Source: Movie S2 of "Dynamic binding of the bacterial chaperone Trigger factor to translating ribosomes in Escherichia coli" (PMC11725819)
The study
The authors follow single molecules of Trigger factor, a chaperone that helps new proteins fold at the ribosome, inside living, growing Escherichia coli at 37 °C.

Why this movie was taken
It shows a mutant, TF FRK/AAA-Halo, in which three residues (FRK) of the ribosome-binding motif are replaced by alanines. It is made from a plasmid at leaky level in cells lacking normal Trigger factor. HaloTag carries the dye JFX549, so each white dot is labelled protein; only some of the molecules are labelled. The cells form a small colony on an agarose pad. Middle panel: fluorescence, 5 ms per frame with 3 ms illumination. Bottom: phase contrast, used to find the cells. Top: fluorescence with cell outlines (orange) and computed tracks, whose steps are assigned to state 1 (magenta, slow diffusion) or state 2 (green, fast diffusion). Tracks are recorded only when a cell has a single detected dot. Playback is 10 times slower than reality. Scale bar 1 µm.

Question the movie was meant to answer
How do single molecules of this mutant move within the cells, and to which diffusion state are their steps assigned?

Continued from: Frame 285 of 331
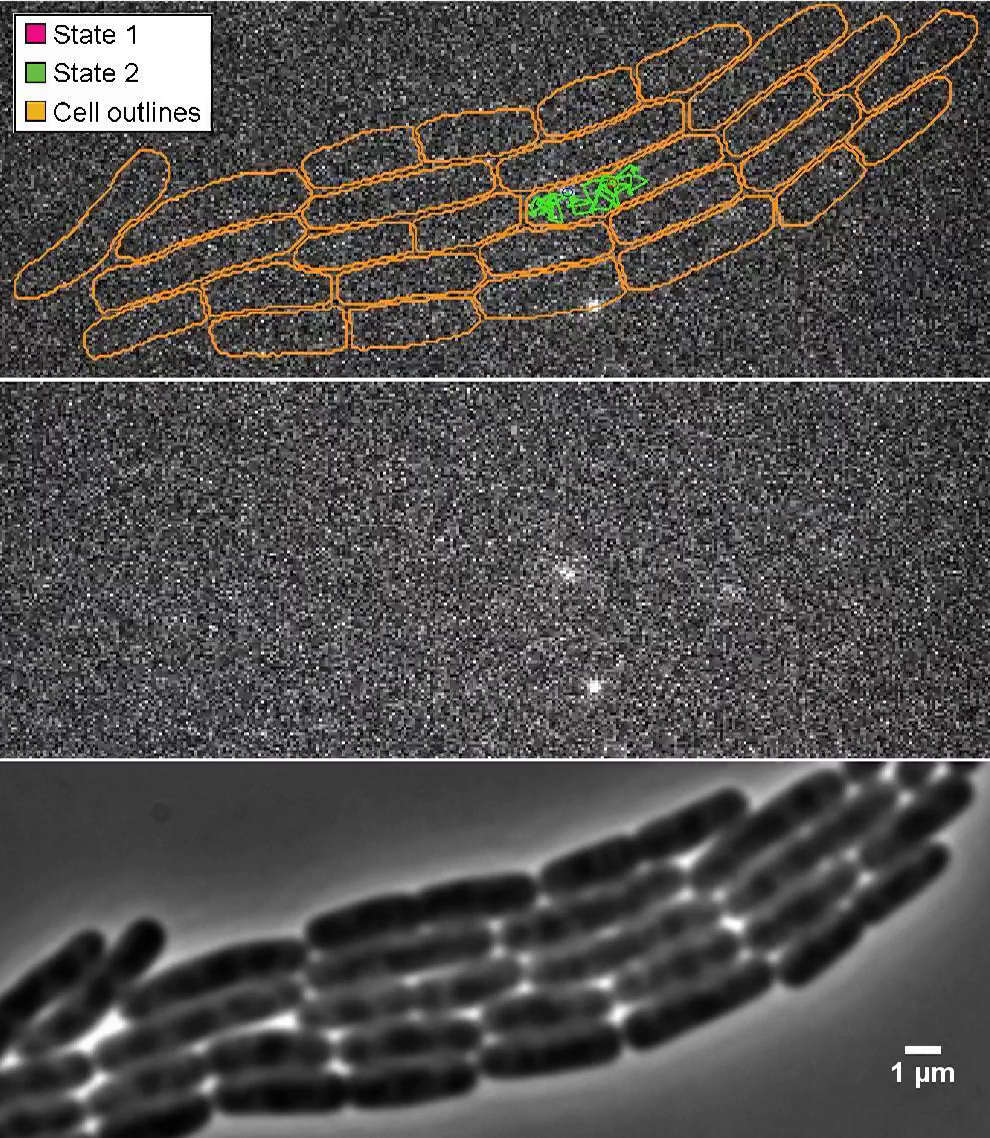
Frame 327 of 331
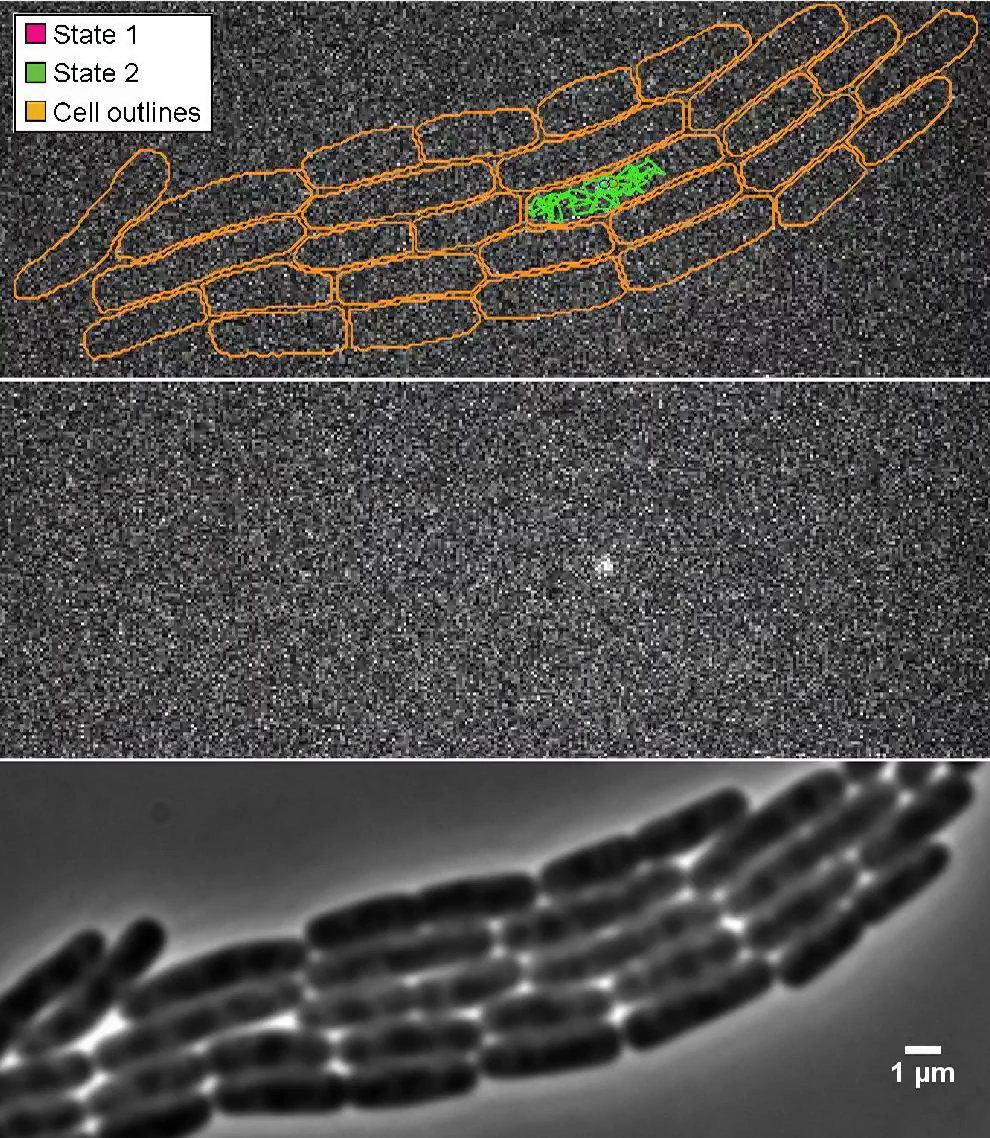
The mid-colony survivor goes on searching its cytoplasm as a free chaperone until almost the end of the movie. From the colony-left half of its cell it works nearly 3 µm along in roughly 130 ms, passing midcell again, then comes about 1.7 µm back in the next 70-80 ms. The new steps are visibly all state 2 and form no tight cluster. Its signal fades partway, then returns bright and elongated across the cell's width, as expected of motion in depth and during the exposure.

This one track has run for nearly 700 ms and covers about 4 µm of a cell nearly 6 µm long. The bottom-row dot is gone by the next exposure after about 10 ms in view, untracked, so its state stays unknown.

Overall, tracked mutant molecules are almost all state 2, with one state 1 exception of about 80 ms. This fits loss of stable ribosome docking, though few molecules were tracked and no wild-type comparison is shown here.

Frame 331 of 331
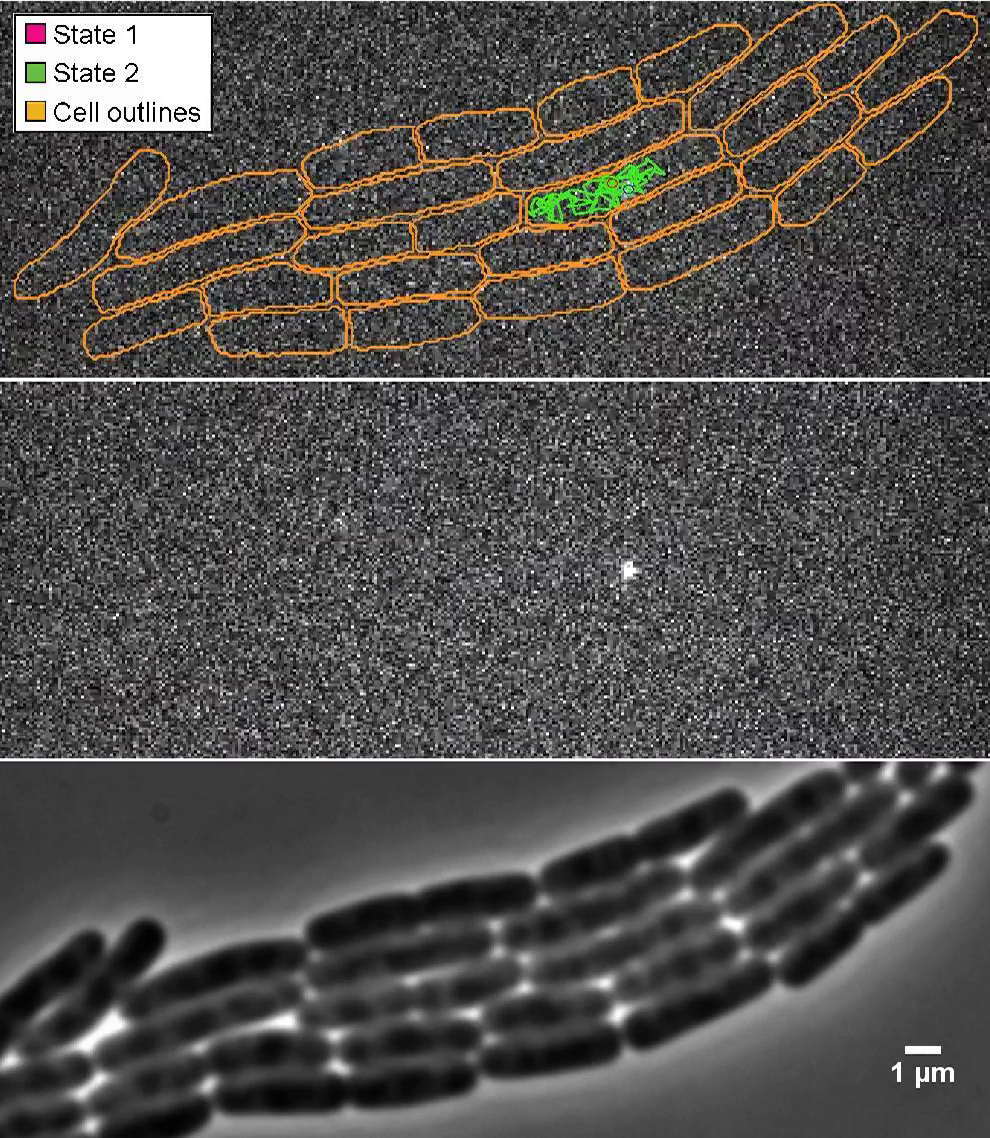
The last chaperone in view is still searching the cytoplasm of its mid-colony cell as a free protein when the record stops. It moves about 0.7 µm back past midcell in 20 ms, again implying a diffusion coefficient of several µm²/s, and no state 1 step can be made out along its track.

Its steps shorten from roughly 0.4 µm to under 0.1 µm, and the blurred spot becomes bright and compact. This may be the start of a brief contact with a ribosome or nascent chain. However, a freely diffusing molecule should make so short a step now and then by chance, and moving into focus would also sharpen it. One nearly still step cannot separate these, unlike the earlier molecule held for about 80 ms.

The molecule is still fluorescent at the end, so its more than 600 ms of state 2 motion is a minimum. No other labelled molecule is clearly visible, so the closing evidence rests on this one.

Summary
Wild-type Trigger factor docks beside the ribosome exit tunnel through its ribosome-binding motif, and docking slows it to ribosome pace. In this movie (about 1.65 s) the FRK/AAA mutant mostly moves as unattached protein.

In the first 0.1 s, several molecules explore their cells in state 2, while one stays within about 0.1 µm in state 1 for some 80 ms and then vanishes within one exposure, probably by bleaching or blinking. The upper-row molecule covers about 3.2 µm of its cell before being lost near 0.36 s. Two molecules in the mid-colony cell meet and separate repeatedly. One is lost at about 0.49 s, and the survivor, now trackable, roams until the end, passing midcell in both directions and visiting a pole. Its last track spans about 4 µm over nearly 0.7 s, all visibly state 2. A bottom-row molecule probably crosses into its neighbour through an unfinished septum. Bleaching and defocus thin the population, so the second half rests largely on the survivor. The cells do not visibly grow, as expected over so short a time.

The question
The tracked mutant molecules move fast, cross much of the cytoplasm, and are assigned almost entirely to state 2. Their typical 5 ms step is about 0.3 µm, an apparent diffusion coefficient near 5 µm²/s that confinement and blur will have lowered; the one state 1 molecule moves about 0.05 µm per step. Frames 23, 60 and 331 show this best, with frame 331 the strongest single case. Frame 1 shows the one clear exception. I saw no sustained switch between states.

The movie answers the question clearly for these molecules, but only partly for the mutant as a population. Few molecules are tracked, fast ones break into several tracks, contacts of a few milliseconds could be missed, and some dim, fixed signals were never tracked. In the companion wild-type movie (S1), state 1 tracks are on display in nearly every frame, against only the first 17 of 331 frames here. That contrast supports loss of stable docking, though labelling density differs and one movie each is not a measurement. Fluorescence correlation in live cells also found more fast protein for this mutant, with some slow protein remaining (PMC9452904).

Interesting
1. One mutant molecule stayed still for at least 80 ms (frames 1 to 17). It could be held by a nascent chain, residual ribosome contact, or nonspecific sticking. The immobility is certain, its cause is not. Fixed but much dimmer, untracked signals in a bottom-row cell toward the right end (one there until roughly 1 s, the other from about 0.3 to 0.62 s) could be similar protein out of focus or unrelated fluorescence. Test whether such events disappear when rifampicin depletes mRNA, or coincide with labelled ribosomes.

2. A bottom-row molecule passed a cell boundary (frames 133 to 136). The bright dot is continuous in time and brightness, and a second, fainter molecule is visible in the neighbour at the same moment, so passage through an unfinished septum is the most likely reading. A coincident bleach and appearance is not excluded. Combine tracking with a septum marker, or bleach one compartment and watch whether the other loses signal.

3. The mid-colony pair repeatedly met and parted (frames 23 to 78), arguing against a lasting dimer between these two, with moderate confidence. Trigger factor dimerises in vitro at micromolar concentration, with the ribosome-binding domain inside the dimer contact (PMC5722895), so the mutation might itself change dimerisation. Dimers with unlabelled partners would still be fast, so state 2 could include them. Test with two-colour labelling across expression levels.

